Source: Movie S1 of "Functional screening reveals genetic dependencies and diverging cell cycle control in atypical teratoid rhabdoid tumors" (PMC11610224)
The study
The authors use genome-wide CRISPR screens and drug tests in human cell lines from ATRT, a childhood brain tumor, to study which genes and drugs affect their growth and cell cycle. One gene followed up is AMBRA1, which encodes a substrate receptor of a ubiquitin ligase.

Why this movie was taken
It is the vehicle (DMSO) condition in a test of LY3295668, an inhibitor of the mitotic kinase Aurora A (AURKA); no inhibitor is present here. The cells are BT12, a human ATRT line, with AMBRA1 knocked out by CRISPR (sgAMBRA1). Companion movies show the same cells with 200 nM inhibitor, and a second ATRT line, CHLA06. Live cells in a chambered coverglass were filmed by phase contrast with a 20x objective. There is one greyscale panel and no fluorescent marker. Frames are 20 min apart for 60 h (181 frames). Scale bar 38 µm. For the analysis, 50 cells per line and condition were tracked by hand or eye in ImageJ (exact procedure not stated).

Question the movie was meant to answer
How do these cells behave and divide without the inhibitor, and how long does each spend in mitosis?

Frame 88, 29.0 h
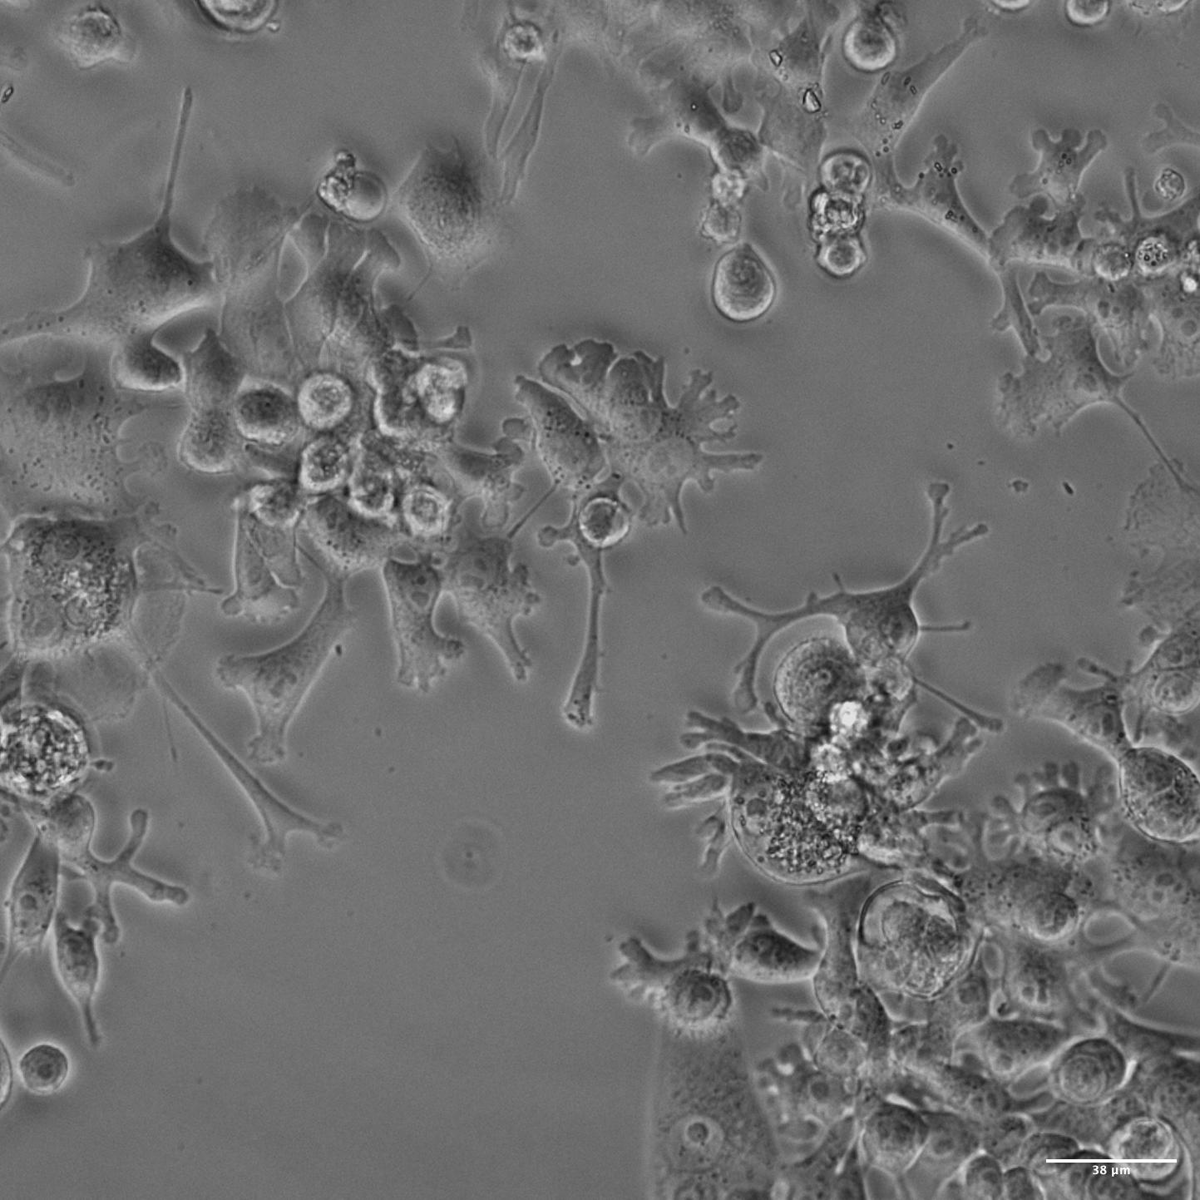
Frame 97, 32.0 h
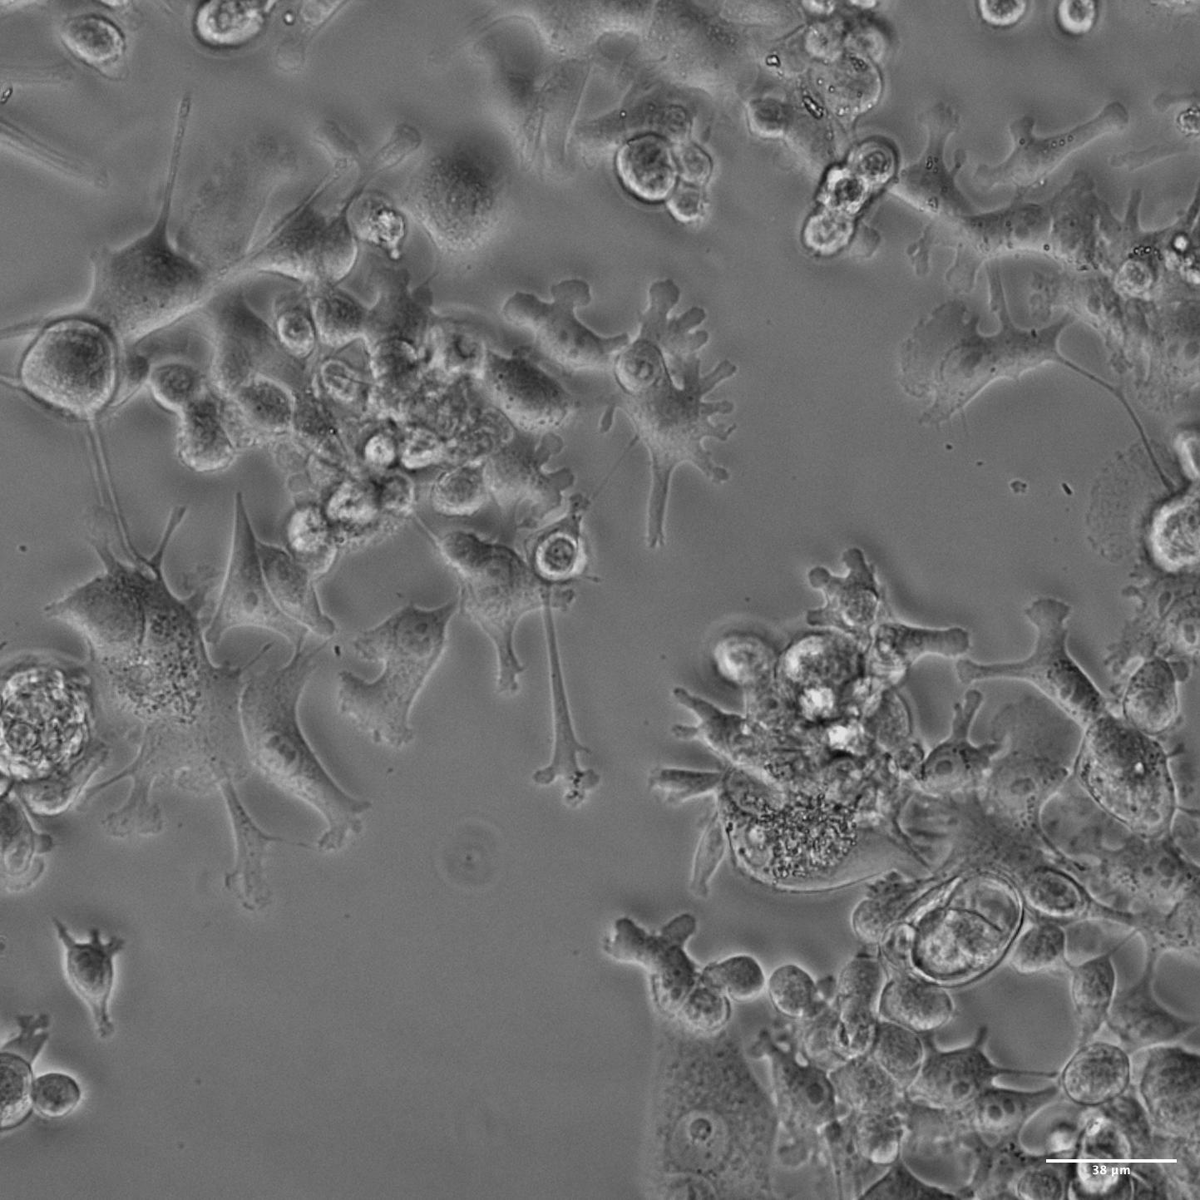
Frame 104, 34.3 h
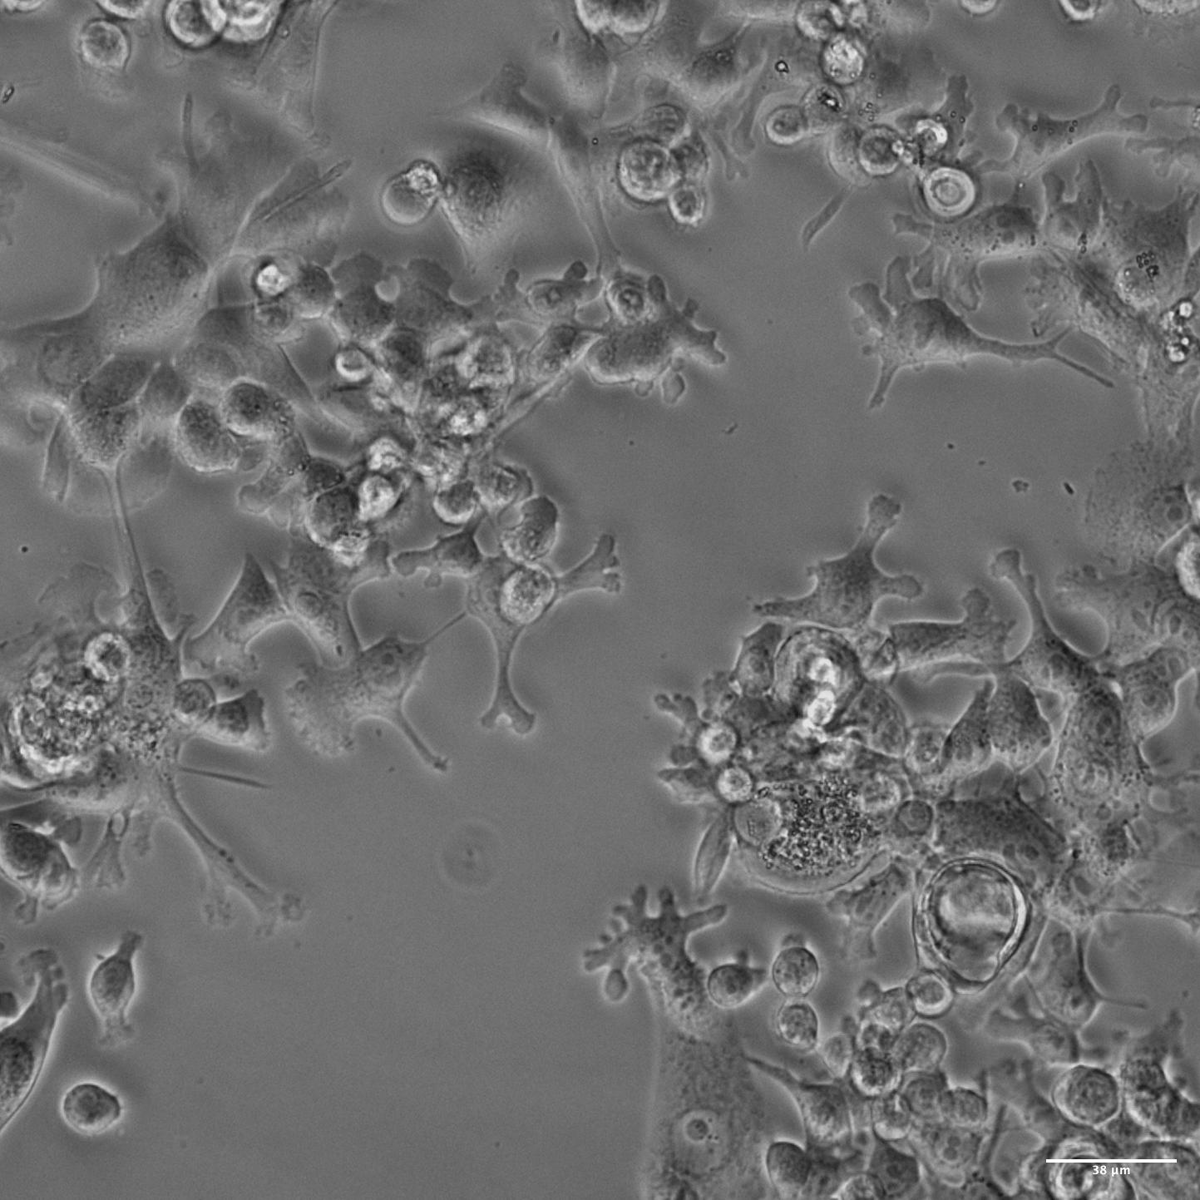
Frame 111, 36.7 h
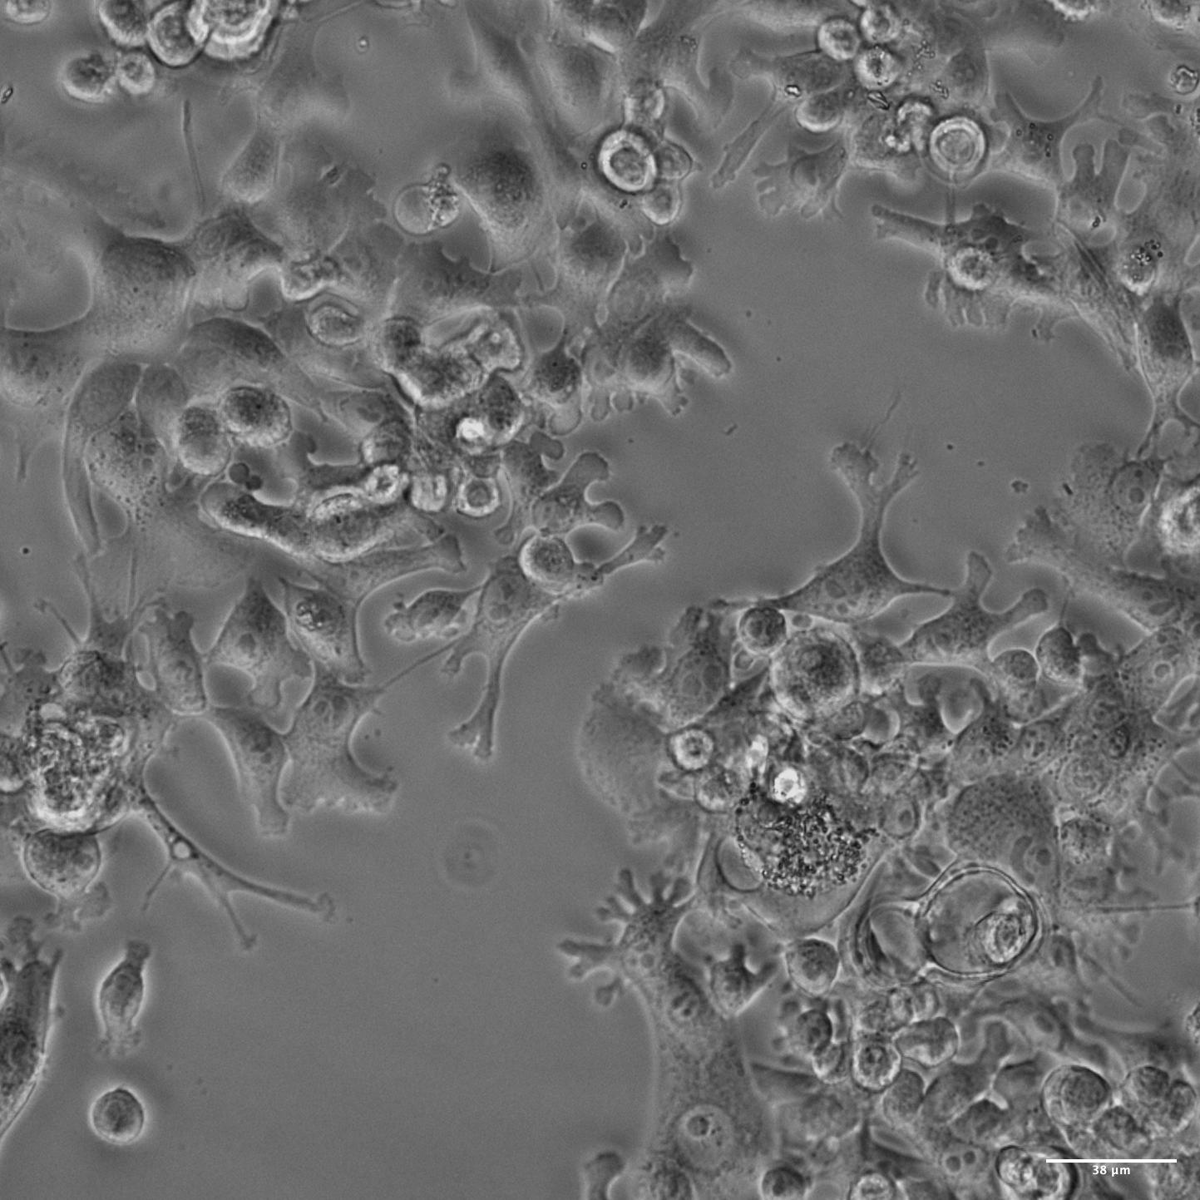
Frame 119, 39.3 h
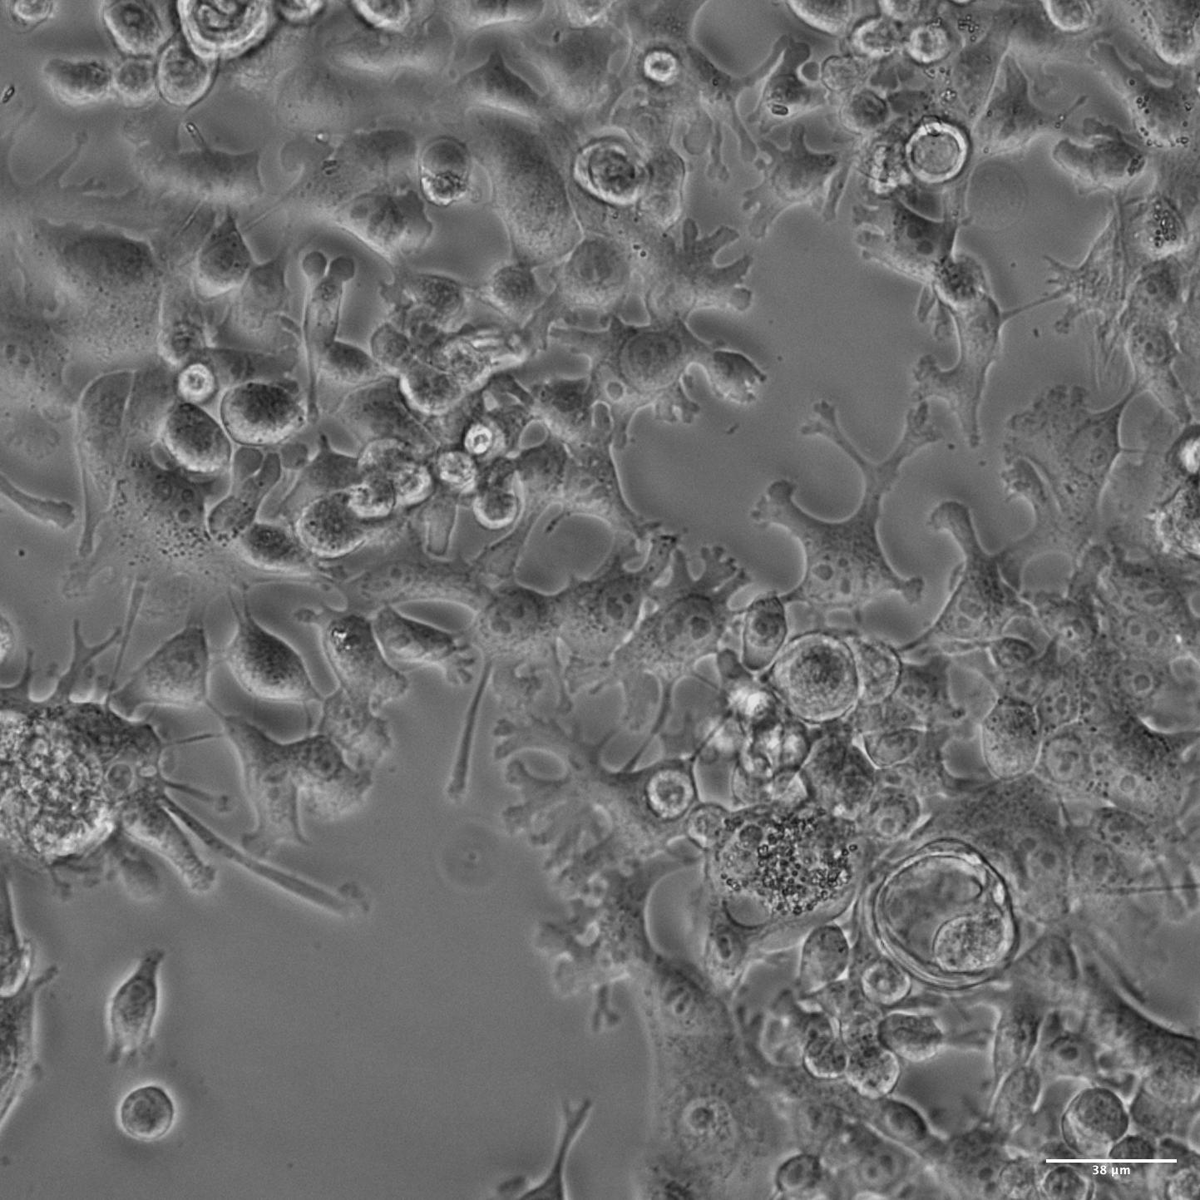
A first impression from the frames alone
An enclosed compartment swells and collapses repeatedly for about 30 h around a persistent body. Seen: the compartment is partitioned at 30.7-32 h, taut at 34 and 37.7-39.3 h, slack or chambered at 36 and 42 h, larger at 48 h, wrinkled at 49.7-50.3 h, large at 53.7 h, smaller at 54.7 h and large again by 56-60 h. An off-centre body is present through most of this. Known: entotic vacuoles, macropinocytic vacuoles and epithelial lumens can all hold fluid, and pressurised lumens can swell slowly and then rupture. Inference: repeated filling and fast release around one lasting body looks more like a pressurised, self-resealing chamber than one-way engulfment and digestion. The movie does not identify the mechanism.

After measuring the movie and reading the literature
Cell balloon's "collapses" are partly loss of focus
One fluid-filled, thin-walled structure holding a granular body lasts over 30 hours and changes shape in this tumor-cell culture, but in two of its four claimed slack moments a blurred, full-size outline is still visible, so repeated pumping is not shown.

No z-stack exists, so true volume could not be tested, and everything below concerns projected shape in one structure.

The structure is real. A single large rounded cell beside the granular vacuolated cell acquires clear chambers at about 26-29 h and becomes a thin, double-walled balloon with a granular body at one side. It was followed through every frame to 60 h, with no splices or brightness jumps.

Repeated collapse is not shown. The first reader named four slack or small states. In two of them, 42 h and 49.7-50.3 h, a large blurred ring surrounds the sharp part: about 1990 µm2 and 1995-2173 µm2, against a sharp 1922 µm2 when fully inflated at 48.7 h. Underlying cells show through it. Blur widens such an outline, but the gap to the sharp areas (1127 and 678 µm2) is much larger than the 13% difference seen with mild blur at 40 h. At the third, 36 h, the sac is slack in shape but larger than at 34.3 h; a lobe then pinches off from view. The fourth, 54.7 h, is unresolved: nested rings suggest an end-on view, yet the outer outline is 23-31% smaller than before and after.

Other measurements also go against a pure focus account. At 43.3-44.7 h the outline is small and no closed envelope could be drawn; it then grows crisply from about 700 to 1922 µm2. Fringes at frames 130-133 leave fluid loss open. That is one candidate event, not a cycle. No rupture, leak, period or fast release was found, so the pressurised, self-resealing chamber is not supported. Tilt or height change is itself an inference.

The body may be an engulfed cell or the cell's own cytoplasm. It looks free at about 35-36 h and joined to or pressed on the wall later. Two other shells with bodies lie in the same field. None of three other movies showed repeated collapse in the frames sampled. With no AMBRA1-intact movie, nothing can be said about the knockout.

The source paper uses these movies for M-phase timing (Fig. 8B) and my searches found no mention of this structure. Entosis with large vacuoles in attached tumor cells and giant single vacuoles are known. What remains is a possible new instance in an ATRT line. A membrane-dye z-stack would decide whether volume changes.

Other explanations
1. Repeatedly pressurised, self-resealing chamber. For: possible sharp fall at 42.7-43.3 h then about 5 h of growth (1 candidate event). Against: 2 of 4 claimed lows keep a full-size envelope and 1 of 4 is not small; no leak, rupture or sawtooth seen. About 7%. 
2. Irregular true volume change by fluid uptake, chamber fusion, budding or resorption, added to focus change. For: partitions and small vacuoles at frames 89-99 and 120-129, pinched lobe at 111-112, the 43.3-48.7 h growth, net growth from 889 µm2 (28 h) to 1397-1945 µm2 (57.7-60 h), smaller envelope at 54.7 h. Against: no height information. About 50% that at least one change above 30% occurred; compatible with the best explanation. 
3. Giant rotating bleb. For: a neighbouring cell's clear bulge at frame 80; balloons in the inhibitor movie. Against: granular double rim around the body late. About 15%. 
4. Different structures in turn. Against: frame-by-frame continuity. Under 5%. 
5. Multicellular lumen. Against: starts as what looks like one rounded cell and no separate rim cells are visible. About 10%.

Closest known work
Nearest opened: PMC5624876 (passages), entosis in attached A431 and MCF7 cells at 1.5-2%. Same: body in a large vacuole of a rounded cell, hourly imaging for 80 h. Differs: 9 of 13 inner cells degraded and 4 of 13 left; no repeated size change in the passages read. 
PMC11542918 (opened, passages): reversible giant single vacuole formed by macropinocytosis-like uptake and fusion in detached MCF-10A cells after actin disruption. Same: one giant fluid space. Differs: drug-induced, no enclosed cell. 
PMC7822940 (opened, passages): cites PIKfyve-dependent shrinkage of entotic vacuoles around dead inner cells. Same: vacuole size can change. Differs: one-way shrinkage. 
PMC5505699 (abstract only): mitosis-driven entosis. PMC3118192 (abstract only): methuosis in glioblastoma cells. 
Searches for rhabdoid cell-in-cell and for collapse cycles gave nothing closer. Left as new: only the cell line, and at most one unproven emptying and refilling event.

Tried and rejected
Kymographs through the compartment were too cluttered to give wall positions. Edge refinement depended on hand boxes and fitted lobed shapes poorly, so no period was fitted. Splicing was rejected: frame differences rise smoothly. Division of the body at frames 157-160 was rejected because one body is seen again by 163-164. My first claim, that tilt and focus explain most of the cycles, was narrowed: it is supported for 2 of the 4 claimed slack states.

